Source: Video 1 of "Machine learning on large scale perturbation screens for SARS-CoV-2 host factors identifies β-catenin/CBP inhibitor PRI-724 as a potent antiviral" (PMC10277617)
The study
The authors use machine learning on genetic and drug screens to predict human host factors needed by SARS-CoV-2, then test PRI-724, a small molecule that disrupts the interaction of β-catenin with CBP, in infected cultured cells.

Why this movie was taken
It belongs to a set following infected cell layers over time with or without the compound. A549-AT cells (human lung adenocarcinoma line stably expressing ACE2 and TMPRSS2) were given 3 µM (high dose) or 1 µM (low dose) PRI-724, or DMSO as control, just before infection at MOI 0.1 with SARS-CoV-2 (B.1.617.2) or SARS-CoV-1 (Frankfurt-1). The file has no descriptive caption; this one is probably SARS-CoV-2 with 3 µM PRI-724, but virus and dose are unsure. Label-free brightfield, single panel, no fluorescent marker; grey levels show cell outlines only. Imaged hourly for 48 h in a plate reader at 37°C, 5% CO2; the last frame is labelled 48 hpi (hours post infection). No scale bar visible in the frames checked.

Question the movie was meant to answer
Does the appearance of the cell layer change during the 48 h after infection in this condition, and if so, when and how?

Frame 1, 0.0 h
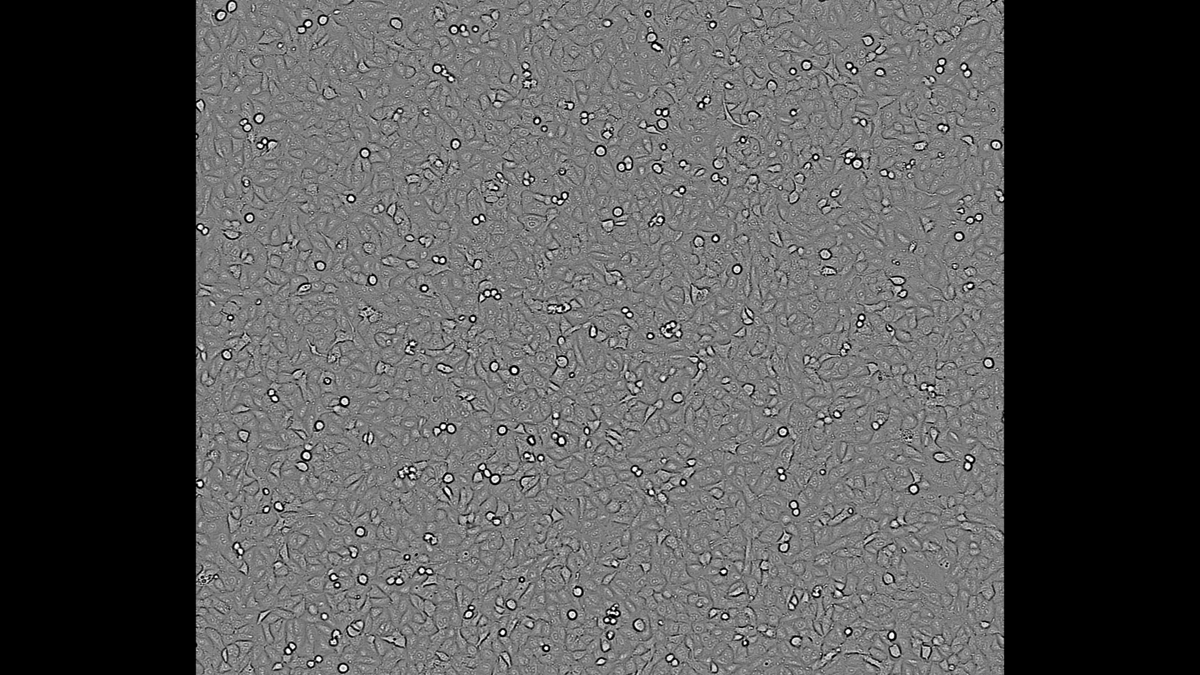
The A549-AT cells form an epithelial sheet of lung adenocarcinoma cells engineered to carry ACE2, which the coronavirus spike binds, and TMPRSS2, which cleaves spike so that the virus can fuse at the cell surface. At MOI 0.1, only about one cell in ten should receive virus at first, so widespread damage would need progeny virus to spread through the layer. In permissive cells, known outcomes are rounding, detachment and death, and spike on infected cells can fuse neighbours into syncytia. PRI-724 blocks β-catenin from using the coactivator CBP, altering Wnt-driven transcription and probably proliferation; the experiment asks whether that host change keeps the layer intact.

At the start the sheet is nearly confluent and looks healthy: most cells lie flat and polygonal or spindle-shaped against their neighbours, many with a visible nucleus and nucleoli. Scattered cells are round and refractile, because they have lifted into thick spheres. Those in equal pairs are probably daughters finishing division, while single spheres could be mitotic, loosely attached or dying. A few lumpy, fragmented clusters are probably dead cells from routine culture turnover. This is too early to be viral damage, so it sets the baseline; infection itself is invisible without a marker.

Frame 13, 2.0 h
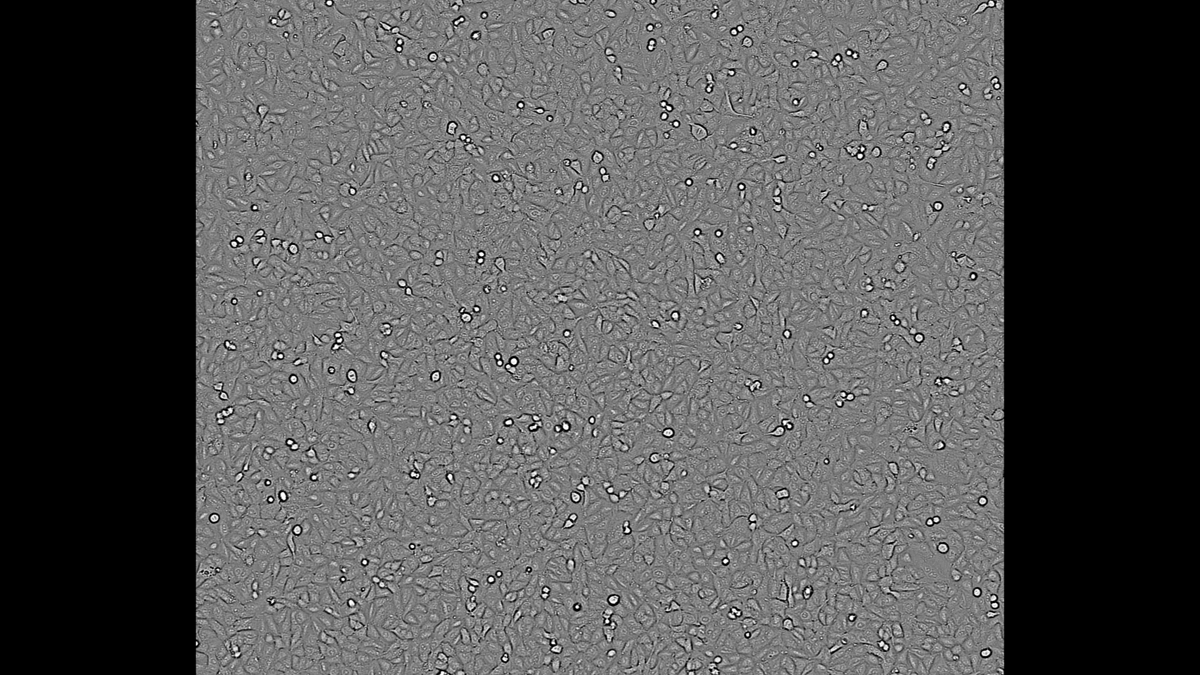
The layer is still behaving like a proliferating epithelium, with individual cells rounding up and flattening again while the sheet stays closed. Between hourly frames most refractile spheres vanish from their old sites and others appear elsewhere, often as equal pairs, while long-lived landmarks such as the curved elongated cell stay put. That favours mitosis for many of them: in cultured epithelial cells, mitotic rounding typically lasts about an hour before the daughters respread. Some spheres may instead be loose cells drifting over the layer, which hourly sampling cannot exclude. Round cells look somewhat fewer at 2 h, but this is too small and brief a change to call a trend.

No syncytia, spreading gaps or wave of detachment have appeared. That is expected, since coronaviruses generally need several hours to make progeny, so it says nothing yet about protection. If PRI-724 is present, it has caused no obvious acute toxicity; any transcriptional effect would probably take longer to show.

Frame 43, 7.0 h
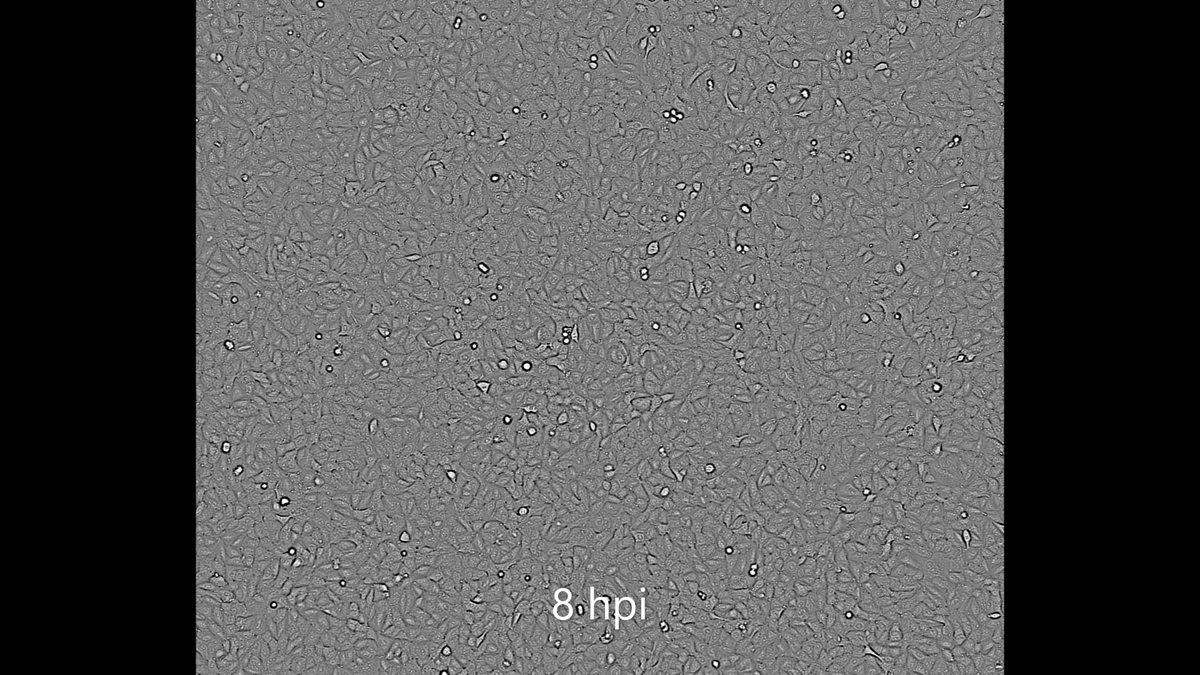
The layer has settled into a flatter, more continuous epithelium, with far fewer cells rounded up at once. The refractile spheres and pairs thin out mainly over the first few hours of this interval, then stay sparse to the 8 hpi stamp, so the decline hinted at earlier is now a real trend. No gaps open where they disappear, so many probably respread as daughter cells. A wave of division ending after handling, crowding, late attachment or early PRI-724 action on proliferation could each explain this; without the DMSO control the movie cannot separate them.

A few small, dark-rimmed spheres hold their places throughout. Over five hours is too long for normal mitosis, so these are probably dead or arrested cells.

No syncytia or spreading damage is visible. In other permissive cells, the first progeny virus is released at about this time, so an intact layer is not yet evidence of protection.

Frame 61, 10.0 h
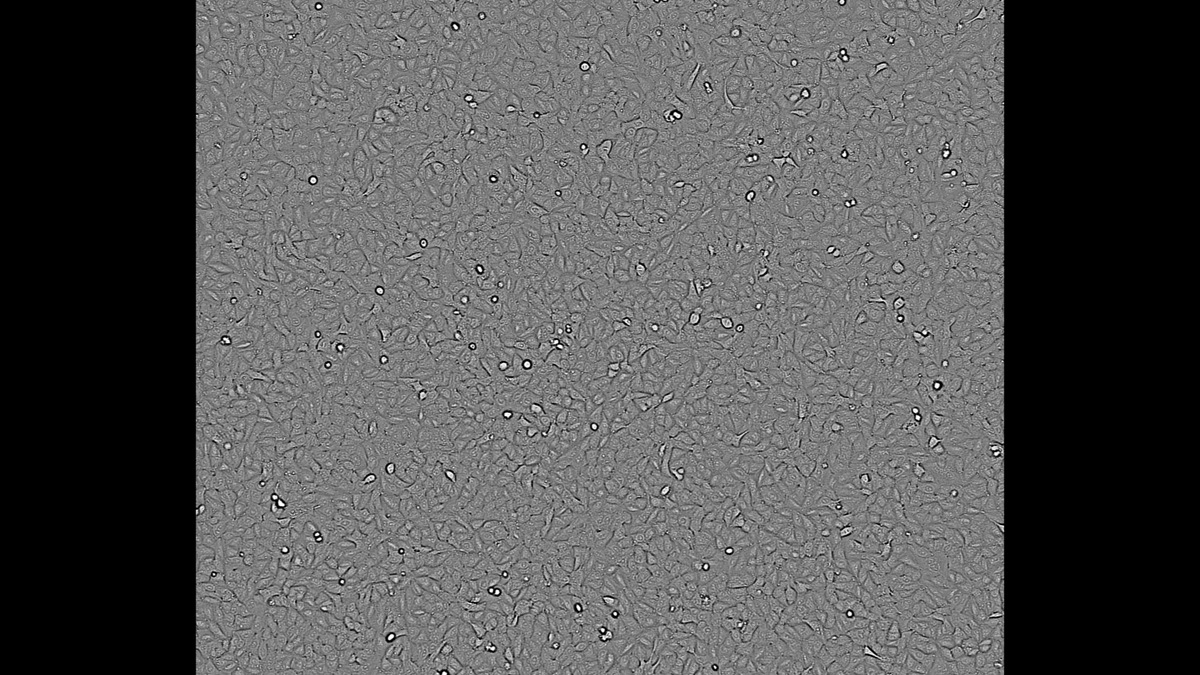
The layer remains a closed epithelium with a low, roughly steady rate of cell turnover past the 8 hpi stamp. Bright equal pairs appear in one hourly frame and are gone from that site in the next, with intact sheet beneath, which fits daughters respreading after division. Some A549-AT cells are therefore probably still cycling, so any PRI-724 present has not visibly stopped division.

Other round cells, including two near the centre of the field, hold their places for all three hours, supporting the earlier reading that they are dead or arrested. A few lumpy, multi-lobed clusters now sit on the sheet, one where a small round pair had been. These are probably blebbing, dying cells, though cells leaving mitosis also bleb briefly. They are isolated and neighbouring cells stay flat, so they do not form a spreading focus.

No syncytia or gaps have appeared. Infected cells could already be releasing virus without changing shape, so protection remains untested.

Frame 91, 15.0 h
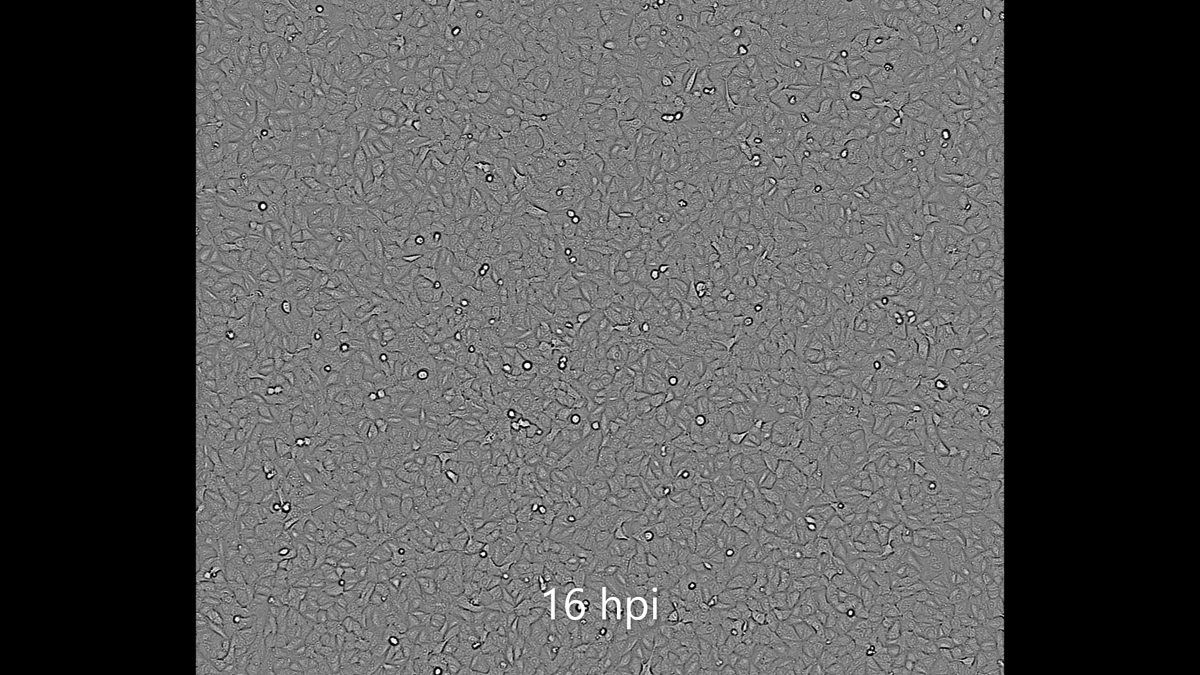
By the 16 hpi stamp, the A549-AT layer is still renewing itself as a closed epithelium, with no net rise in rounded cells. Bright equal pairs appear and flatten within about an hour, including two close together late in the interval, which fits continuing mitosis. Any PRI-724 present has therefore not fully stopped proliferation.

The central pair of round cells still holds its place, as do a few others, consistent with dead or arrested cells. One small group of neighbours briefly contracts into a bright, irregular cluster, and similar clusters return nearby before the sheet looks closed again. These could be division, local contraction or early cell stress. A new lumpy cluster beside a long-lived sphere is probably dying cells, but the surrounding cells remain flat.

First-infected cells have probably had time to release progeny and infect neighbours, so the absence of syncytia or widening gaps is more informative than before. It still cannot separate protection from poor infection or damage that appears later.

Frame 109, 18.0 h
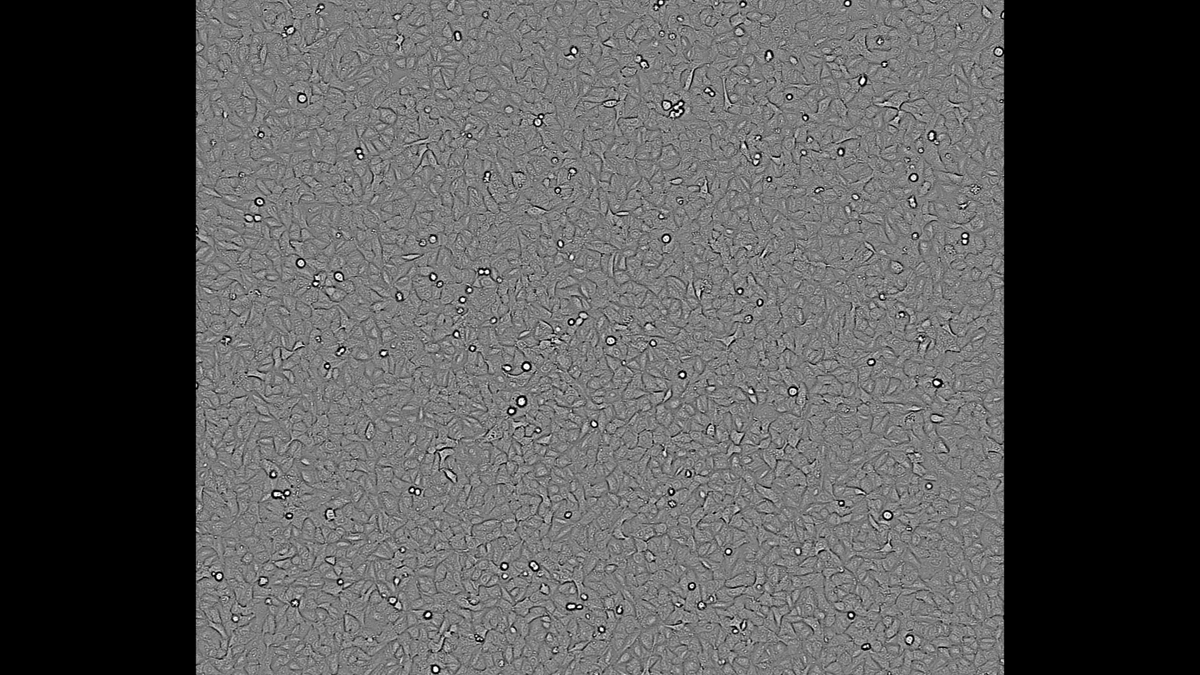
The A549-AT layer is still proliferating as a closed epithelium about 18 h after infection, now with more direct evidence for division. At least three single spheres in widely separated parts of the sheet become equal pairs at the same sites an hour later, as expected when a mitotic cell completes cytokinesis. Any PRI-724 present has therefore not blocked mitosis or cell separation, although it could still be slowing the cycle.

Death continues at isolated sites. Beside the long-lived central sphere, a strongly blebbing cell becomes a smooth sphere and stays rounded into the next hour; apoptosis, perhaps followed by swelling, is likely. The lumpy cluster I called dying at 15 h has largely flattened by the next hour, so some of its cells may instead have been dividing.

A recurring bright group elsewhere grows to several round cells by the end. It could be local division, death or early infection damage, but its neighbours remain flat. No gap has opened. Toward the upper edge a few nuclei now lie close together with little border visible between them, which could be a very small fusion or simply thin, flat cells. Spreading cytopathic damage is not yet apparent.

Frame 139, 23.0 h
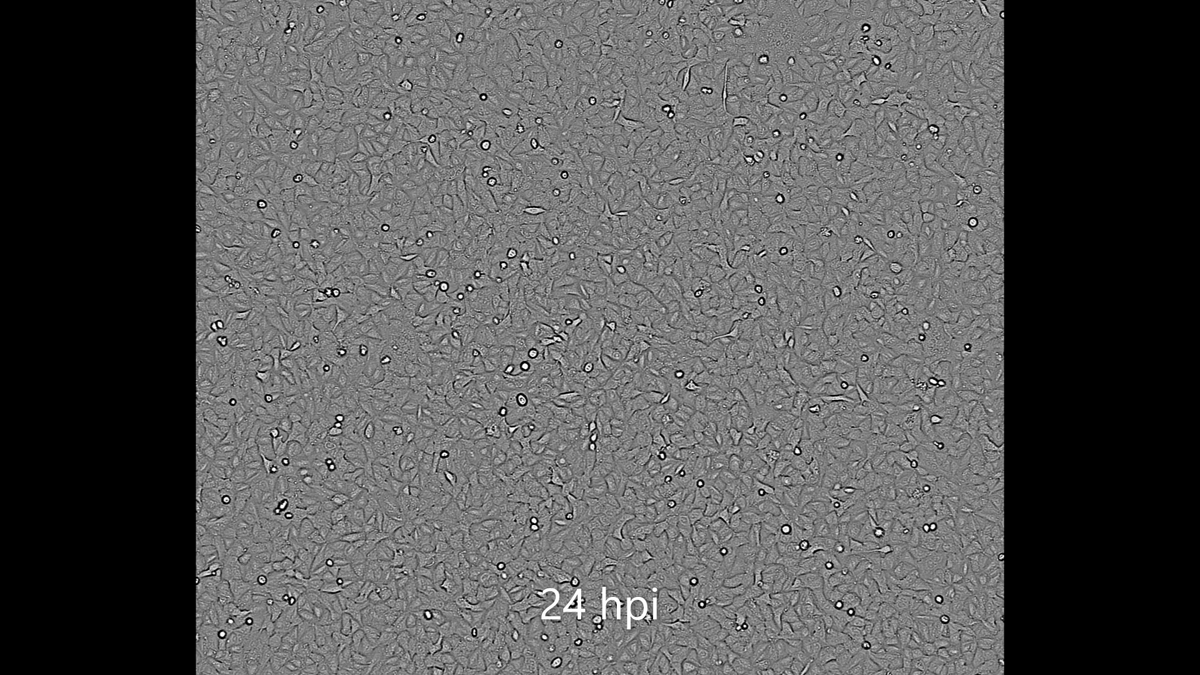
The A549-AT layer probably shows its first infection damage in this interval, as neighbouring cells begin to fuse. Toward the upper edge, cell borders fade from about 20 h, and by 22-23 h at least half a dozen ring-shaped nuclei cluster in a smooth area with no outlines between them. Fainter borderless, speckled patches are also present near the right edge and left of centre. This fits syncytia, in which spike on infected cells, cleaved by TMPRSS2, merges neighbouring membranes; other A549 lines carrying ACE2 and TMPRSS2 form them when infected with SARS-CoV-2 [PMC9318744]. Without a viral or membrane marker, fusion remains an inference.

Rounded cells also increase, from about 150 at 18 h to 200 at 23 h. In one neighbourhood, a sphere beside an existing pair splits into a second equal pair within an hour, then flattens, so some are mitotic. The original pair stays rounded for about four hours, so others may be arrested or dying.

The growing bright group I flagged at 18 h shrinks to a small pair, which weakens infection damage there. The sheet is still closed at the 24 hpi stamp: fusion removes borders but not yet cover. Infection has therefore probably spread between cells at a few foci, while most of the layer looks unchanged.

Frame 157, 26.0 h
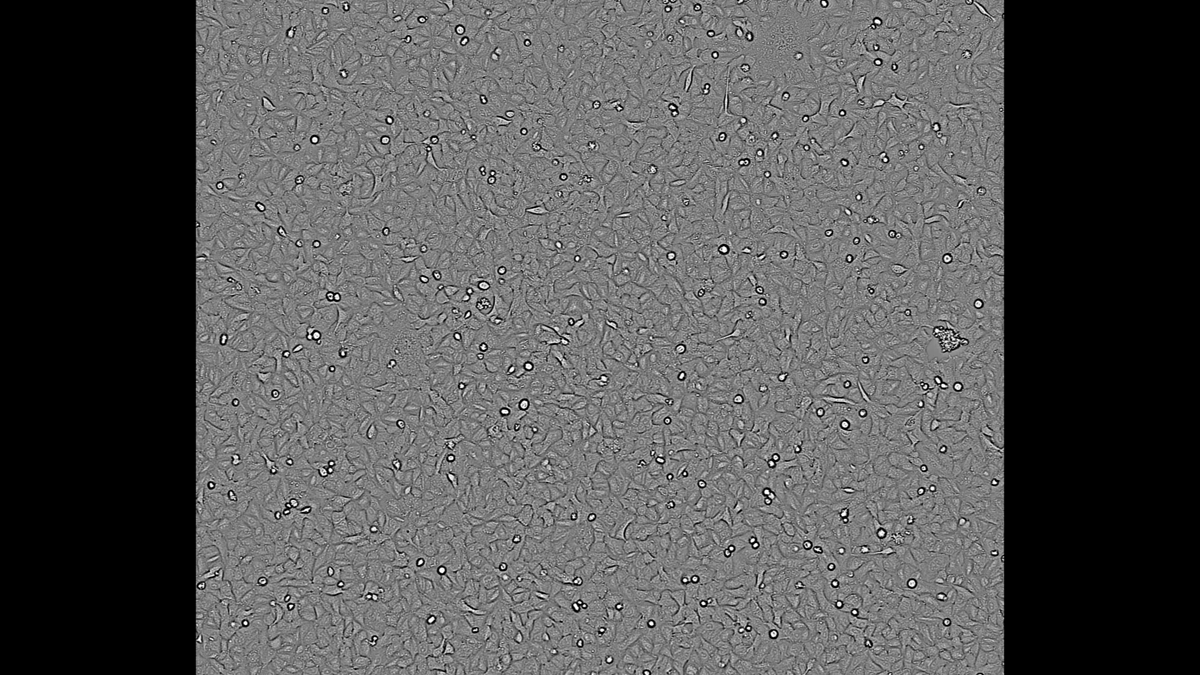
The first probable syncytium collapses and opens the first gap in the A549-AT layer. Near the right edge, the borderless, speckled patch stays flat through 25 h; by 26 h it has drawn into a rough, vesicle-filled clump at the same site, beside a small crescent of bare substrate. The clump therefore formed in place rather than drifting in. Its shared cytoplasm probably lost adhesion as a unit and actomyosin tension pulled it inward, within an hour at most.

Toward the upper edge, the larger patch stays flat and is now smoother than the surrounding sheet, with nuclei gathered near its centre. Left of centre, another speckled patch persists. Separately, a large flat cell between that patch and the middle of the field is replaced by 26 h by a blebbing, granular body inside a rounded outline. It is little larger than an ordinary rounded cell, so one cell, or a fusion of very few, is probably dying there.

Rounded cells keep rising slightly, to about 225, and round pairs still appear, so division probably continues alongside death. Most of the sheet stays closed. Any PRI-724 present has probably not prevented infection everywhere, though it may limit it.

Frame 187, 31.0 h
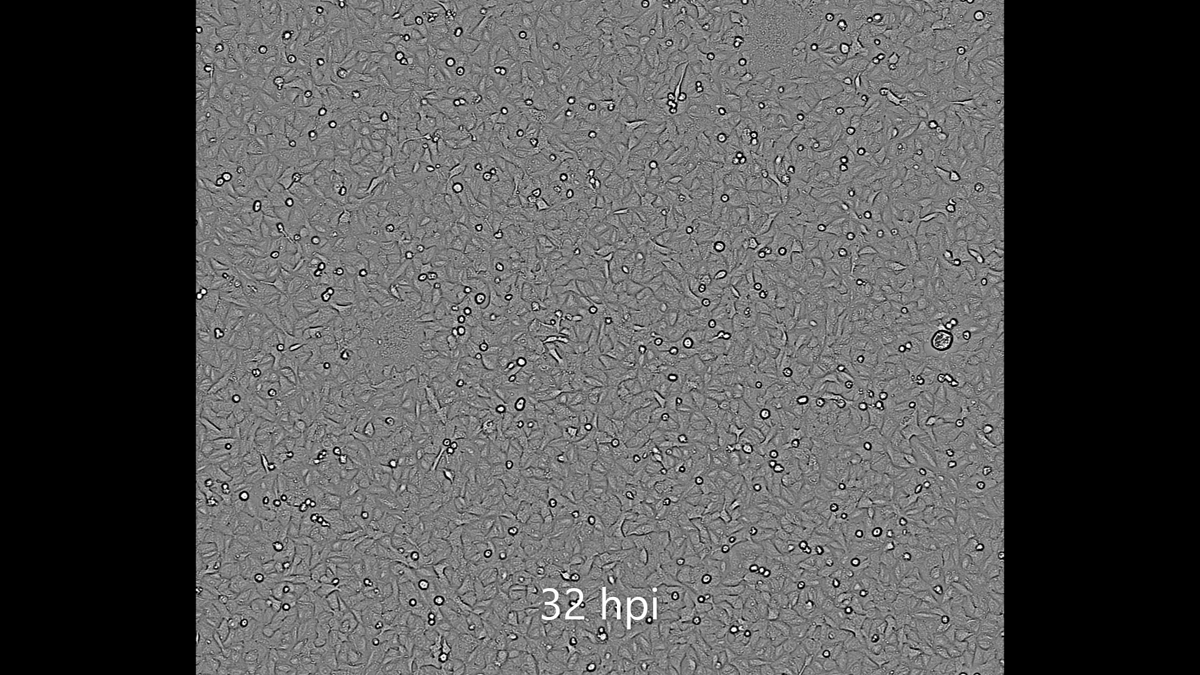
Cell fusion probably continues at a few foci, while neighbours repair the first gap. The collapsed syncytium near the right edge draws in over about two hours to a compact body with a smooth outline, then holds that shape to the 32 hpi stamp. The bare crescent beside it narrows to a thin sliver by 30-31 h, so adjacent A549-AT cells can still spread into free substrate.

The smooth patch toward the upper edge persists without collapsing. Left of centre, the second speckled patch becomes broader and smoother, most clearly at 28-29 h, probably as fused cells recruit neighbours. The nearby blebbing body becomes a smooth sphere within an hour and stays there inside its curved outline, consistent with a dying cell that remains stuck to the sheet.

Rounded cells rise by about half, from roughly 225 to 330, across the whole field rather than only around the foci. About three-quarters keep their sites from one hour to the next, so most are no longer ordinary dividing cells, although a sphere beside the right-edge body still becomes an equal pair. Infection, PRI-724 or culture age could cause this slow rounding. No wave of detachment has begun, and without DMSO the limited damage cannot be credited to the compound.

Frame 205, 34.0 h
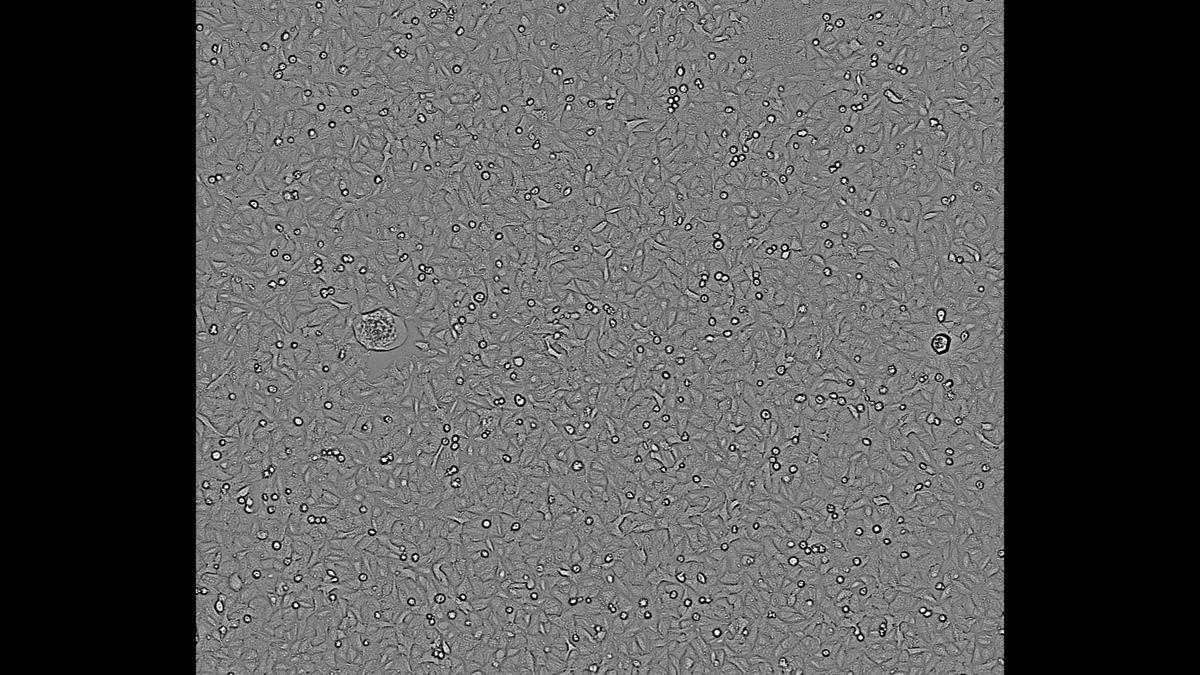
The syncytium left of centre collapses, opening a second and larger gap in the A549-AT layer. It stays flat and smooth through 32 h. At 33 h it turns coarse and vesicle-filled as its rim begins to pull away, and by 34 h it has drawn into a rounded, granular mass with a smooth border, leaving bare substrate beside it. Cells that had fused over several hours thus fail together within about two: their shared cytoplasm probably vacuolates, adhesions release and actomyosin tension pulls the whole unit inward.

This repeats the course already seen near the right edge, from smooth patch to compact body in place. That strengthens the syncytium reading, and the right-edge body persists. The patch toward the upper edge remains flat and could follow the same course.

Neighbours around the new gap stay largely flat and attached. Rounded cells continue their slow rise, to about 360, roughly three times their number at 10-15 h. At least one still divides: a sphere at 32 h becomes an equal pair at 33 h. By 34 h, however, that pair has flattened into what looks like one broad cell, so cytokinesis may have failed, unless the border between the daughters is too faint to see.

